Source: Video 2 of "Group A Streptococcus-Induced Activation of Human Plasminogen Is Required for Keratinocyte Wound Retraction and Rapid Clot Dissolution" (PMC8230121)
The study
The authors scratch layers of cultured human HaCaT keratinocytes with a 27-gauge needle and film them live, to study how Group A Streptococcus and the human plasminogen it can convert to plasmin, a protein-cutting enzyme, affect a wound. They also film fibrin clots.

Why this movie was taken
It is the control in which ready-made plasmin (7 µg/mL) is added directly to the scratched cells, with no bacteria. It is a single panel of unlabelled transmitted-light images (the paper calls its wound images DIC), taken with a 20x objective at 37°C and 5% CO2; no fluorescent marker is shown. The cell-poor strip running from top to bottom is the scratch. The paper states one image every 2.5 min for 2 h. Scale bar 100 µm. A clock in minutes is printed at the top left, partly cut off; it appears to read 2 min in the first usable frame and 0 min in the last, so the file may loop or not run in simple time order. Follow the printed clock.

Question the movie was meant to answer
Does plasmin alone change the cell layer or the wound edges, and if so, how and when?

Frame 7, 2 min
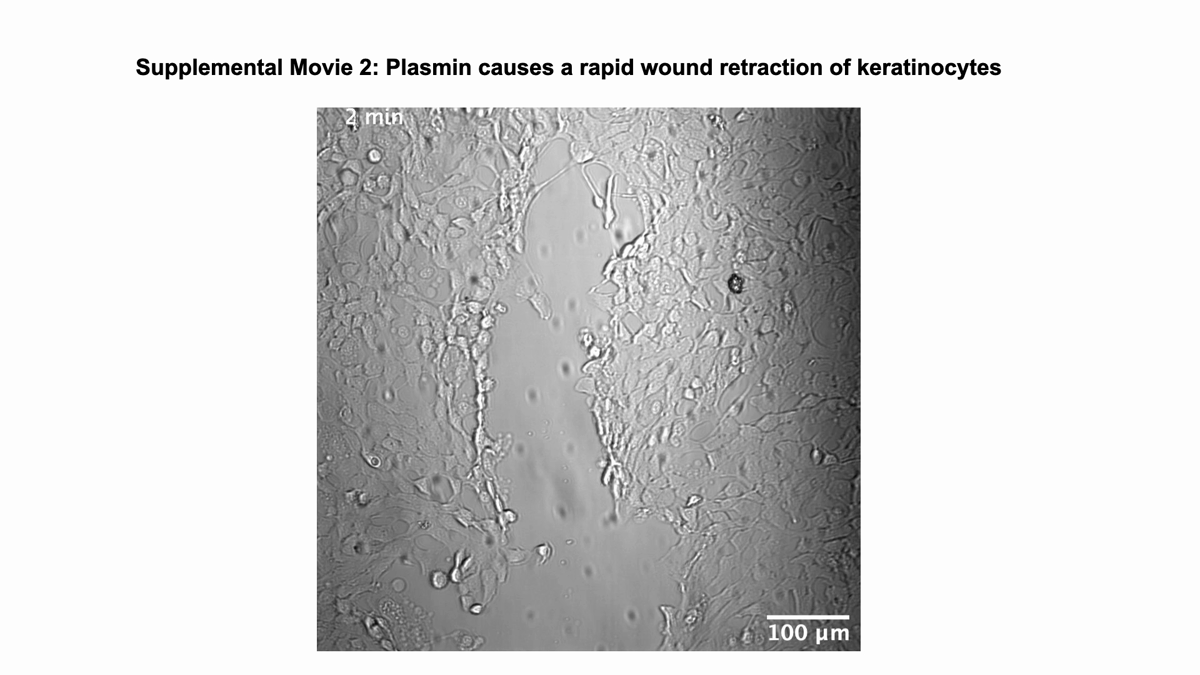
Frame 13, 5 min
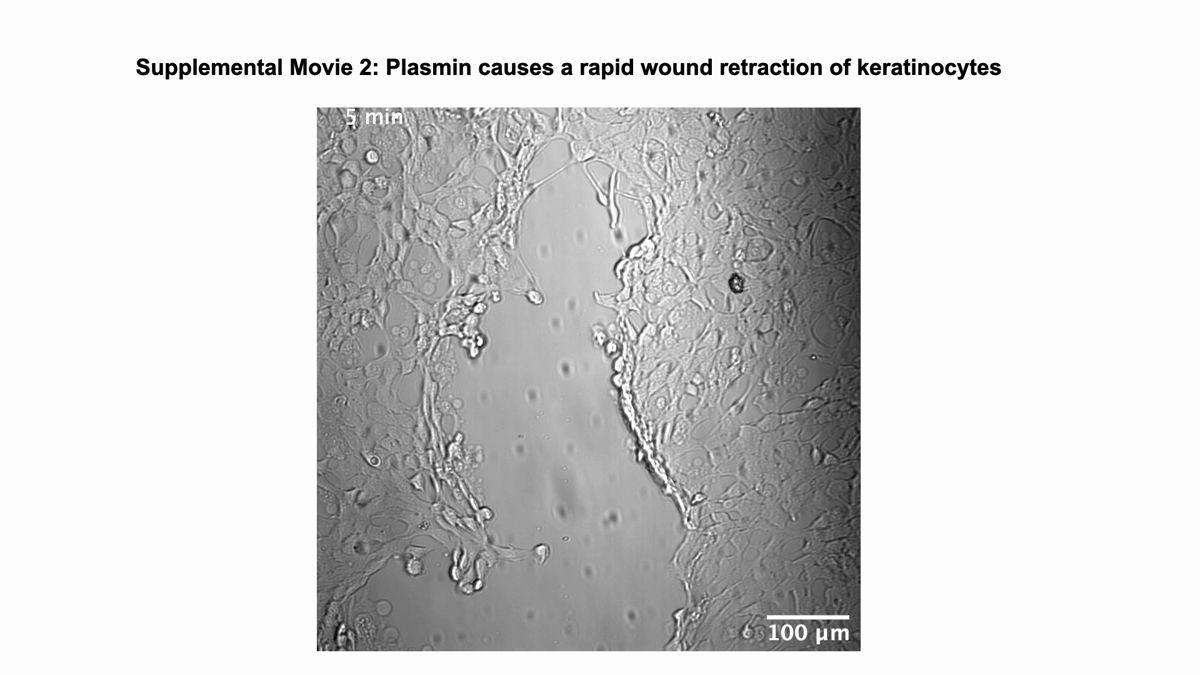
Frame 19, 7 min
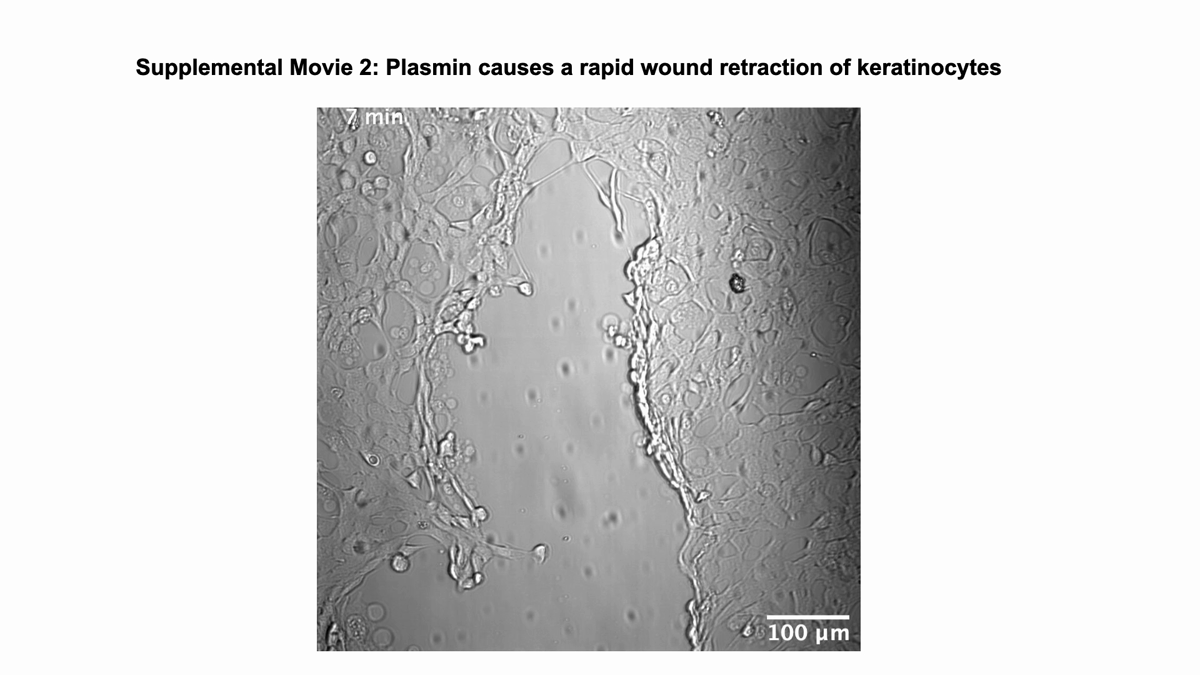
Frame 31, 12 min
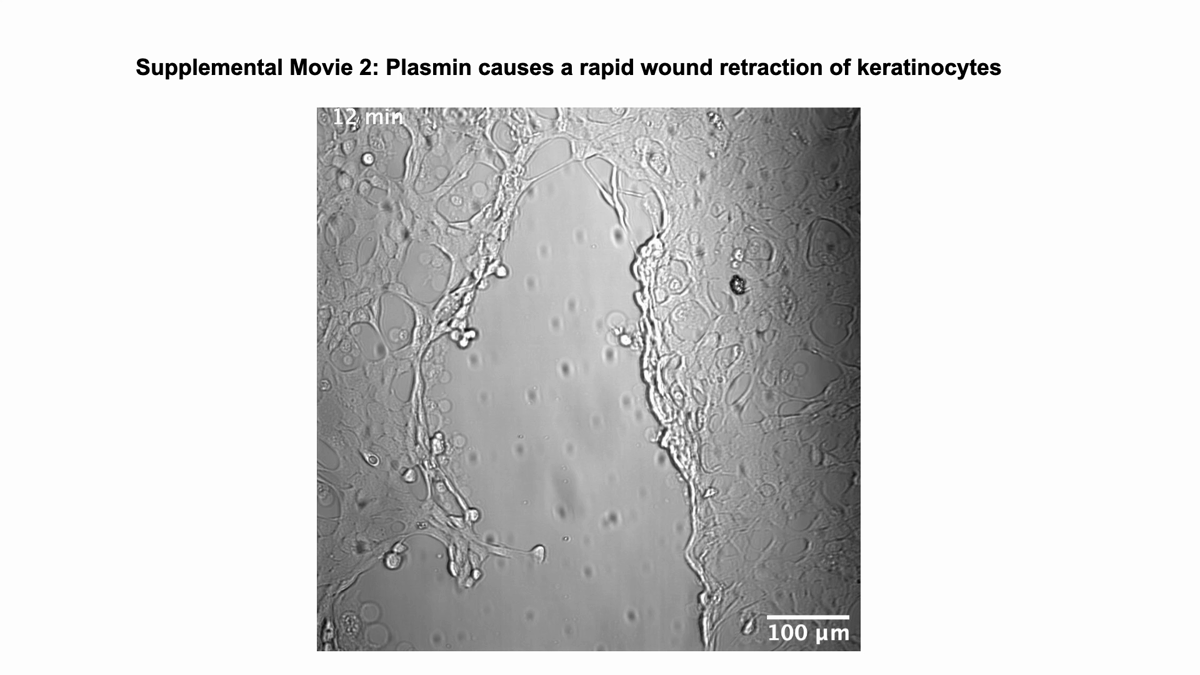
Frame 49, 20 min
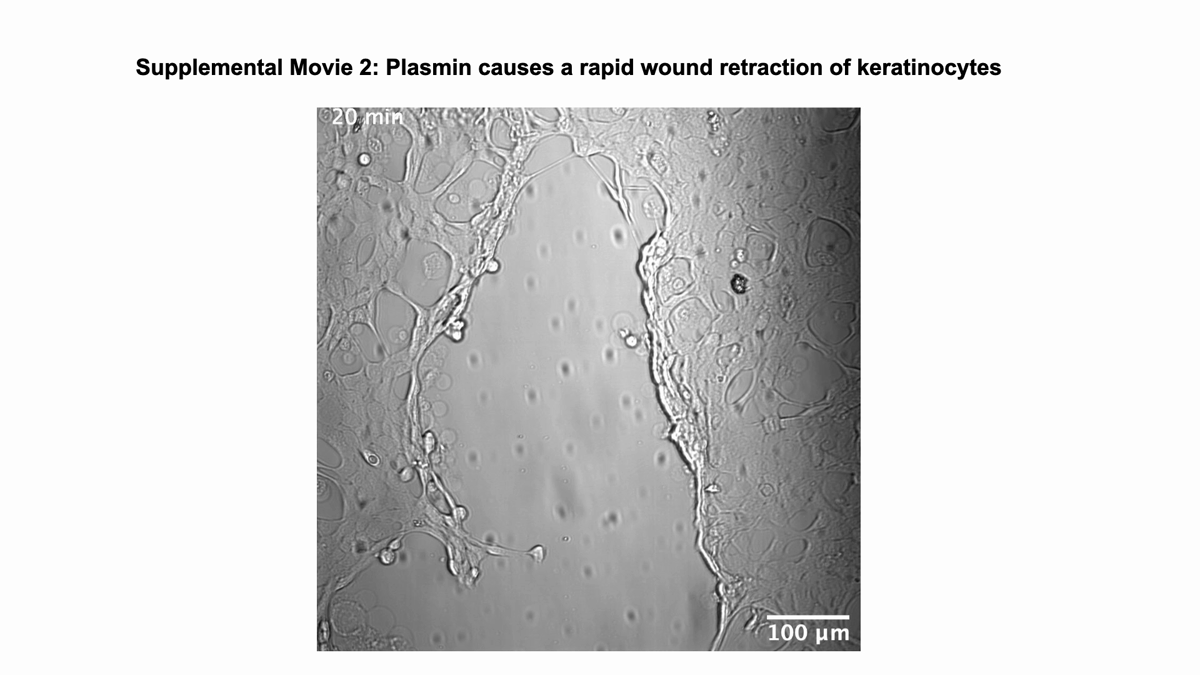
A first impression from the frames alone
The layer behaves like a dewetting film: rounded holes with thick rims that grow and merge. Seen: smooth, rounded spaces open at many separate sites by 5 min, some far from the cut. Their borders thicken into strands, cells gather into a ridge at the wound margin, and two spaces merge at about 67 min. Known: tissue sheets can dewet when cell-cell cohesion and contractility outweigh substrate adhesion. Inference: plasmin may shift that balance throughout the layer, so the scratch is only the largest of many holes. That would be a different description from a wound-edge response.

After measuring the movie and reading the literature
Plasmin opens round holes throughout skin-cell sheet
After plasmin is added, a scratched skin-cell sheet not only pulls back from the cut but opens rounded holes away from it, and similar holes appear hours later in three plasminogen movies that the paper scores as not retracting.

What is missing comes first. No file shows plasmin on an unwounded sheet, a buffer-only sheet, or plasminogen with an inhibitor, and nothing measures tension or adhesion. The cause of what follows is therefore inferred.

Ready-made plasmin changes the sheet well beyond its cut edge. In the true zero-minute image, stored at the end of the file, the scratch is narrow. By 2.5-5 min the margins have drawn back and rounded clear areas have opened behind both. Of eight holes that could be traced, six are larger at 120 than at 20 min and two are smaller; two of the six also fall back from a maximum. The far-right hole reaches about 13600 um2, and one left-hand hole absorbs its neighbour by about 67 min. Edge contrast rises in five of eight and falls in three; thickness was not measured.

I first suspected that holes form around damaged cells left stuck, because about nine of ten chosen holes hold a blebbing, nucleus-like body. A wider check of all clear spaces found such a body in only about 11 of 20. Remnants are common, but not required, and whether those cells are dead is untested.

Similar holes appear late in all four opened movies with plasminogen: with bacteria (Movie 1), alone (Movie 4), and with mutants lacking streptokinase (Movie 8) or PAM (Movie 9). Movie 9 is perforated throughout by 10 h. Movie 8 opens holes while its wound narrows. Movie 3, bacteria without plasminogen, shows no clear counterpart. This is one movie per condition, by eye. My automated count does not separate Movie 3 from Movies 1, 2 and 4, and it starts at 11 in Movie 9; only the large rises in Movies 8 and 9 help.

The paper measures wound width and concludes that the mutants cannot generate plasmin, while its own panels display the holes without comment. Slow conversion by the cells' own activators, or by streptokinase in the PAM mutant, would explain them. That reasoning was printed for 3T3 monolayers in 1979, so plasmin disrupting a monolayer is known; the hole pattern in keratinocytes and in these controls is what remains.

My judgement: plasmin weakens attachment broadly, and a cohesive sheet opens at free edges and weak points. Dewetting is a fair analogy, not a demonstrated mechanism. Deciding tests are unwounded sheets with plasmin, a 10 h buffer-only movie, plasminogen with a plasmin or urokinase inhibitor, and myosin inhibition with a death dye during opening.

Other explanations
(1) Death or detachment of individual cells makes the holes, neighbours passive: about 15%. For: blebbing remnants in about 11 of 20 spaces. Against: about 9 of 20 have none; C and G far outgrow a remnant; edges are smooth and the wound retracts at the same time. The paper's ethidium assay found no difference between wild type and dSK, but at MOI 10 and 100 ug/mL hPg, not for plasmin alone. (2) Ageing or serum-free medium alone: about 10% for the late holes in Movies 4, 8 and 9; unlikely for 2.5-5 min in Movie 2. Movie 3 over 10 h argues against it, n=1. (3) Pre-existing gaps in a 90% confluent layer or large flat cells read as holes: about 10% as the full account, and likely for where some holes start; growth and merger go beyond it. (4) Focus, drift or display artefact: under 1%; fixed specks stay while borders move.

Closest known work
Nearest, opened by word search: PMC2009998, confluent 3T3 fibroblast monolayers disrupted by activated plasminogen, with a weaker effect of plasminogen alone attributed to the cells' own activator; gaps between cells mentioned in related work. Same: plasmin disrupts unwounded monolayers and plasminogen alone acts weakly. Left as new: keratinocytes, minutes-scale live opening, growth, shrinkage and merger of rounded holes, and their presence in this paper's controls. Abstract openings only: PMC3568866 (plasmin retracts and detaches glial cells within 30 min to 4 h), PMC13469578 (model of spontaneous holes in MDCK monolayers, no protease), PMC10165398 (adhesion loss triggers rounding), PMC2486324 (plasmin and keratinocyte migration). Tissue dewetting is known from memory; my search did not retrieve a primary paper on it.

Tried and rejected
Claim that holes are generally seeded by damaged cells: withdrawn after the wider check (about 11 of 20 with a remnant). Claim that every hole grows: rejected (2 of 8 smaller). Two texture segmentations failed. Ring detector, start to end: Movie 2 5 to 9, Movie 1 4 to 7, Movie 3 2 to 7, Movie 4 5 to 10, Movie 8 4 to 16, Movie 9 11 to 25; areas um2 Movie 3 12414 to 13679, Movie 1 14908 to 16128, Movie 2 8002 to 25134, Movie 4 11994 to 28562, Movie 8 8226 to 36001, Movie 9 18909 to 81651. Against my reading: the count also rises in Movie 3 (five hits lie along its lower edge) and Movie 9 already scores 11 at the start, so by number it does not separate Movie 3 from Movies 1, 2 or 4, and Movie 1's area barely rises. It also misses large holes. A finer run ended without output. No retraction time constant was fitted.

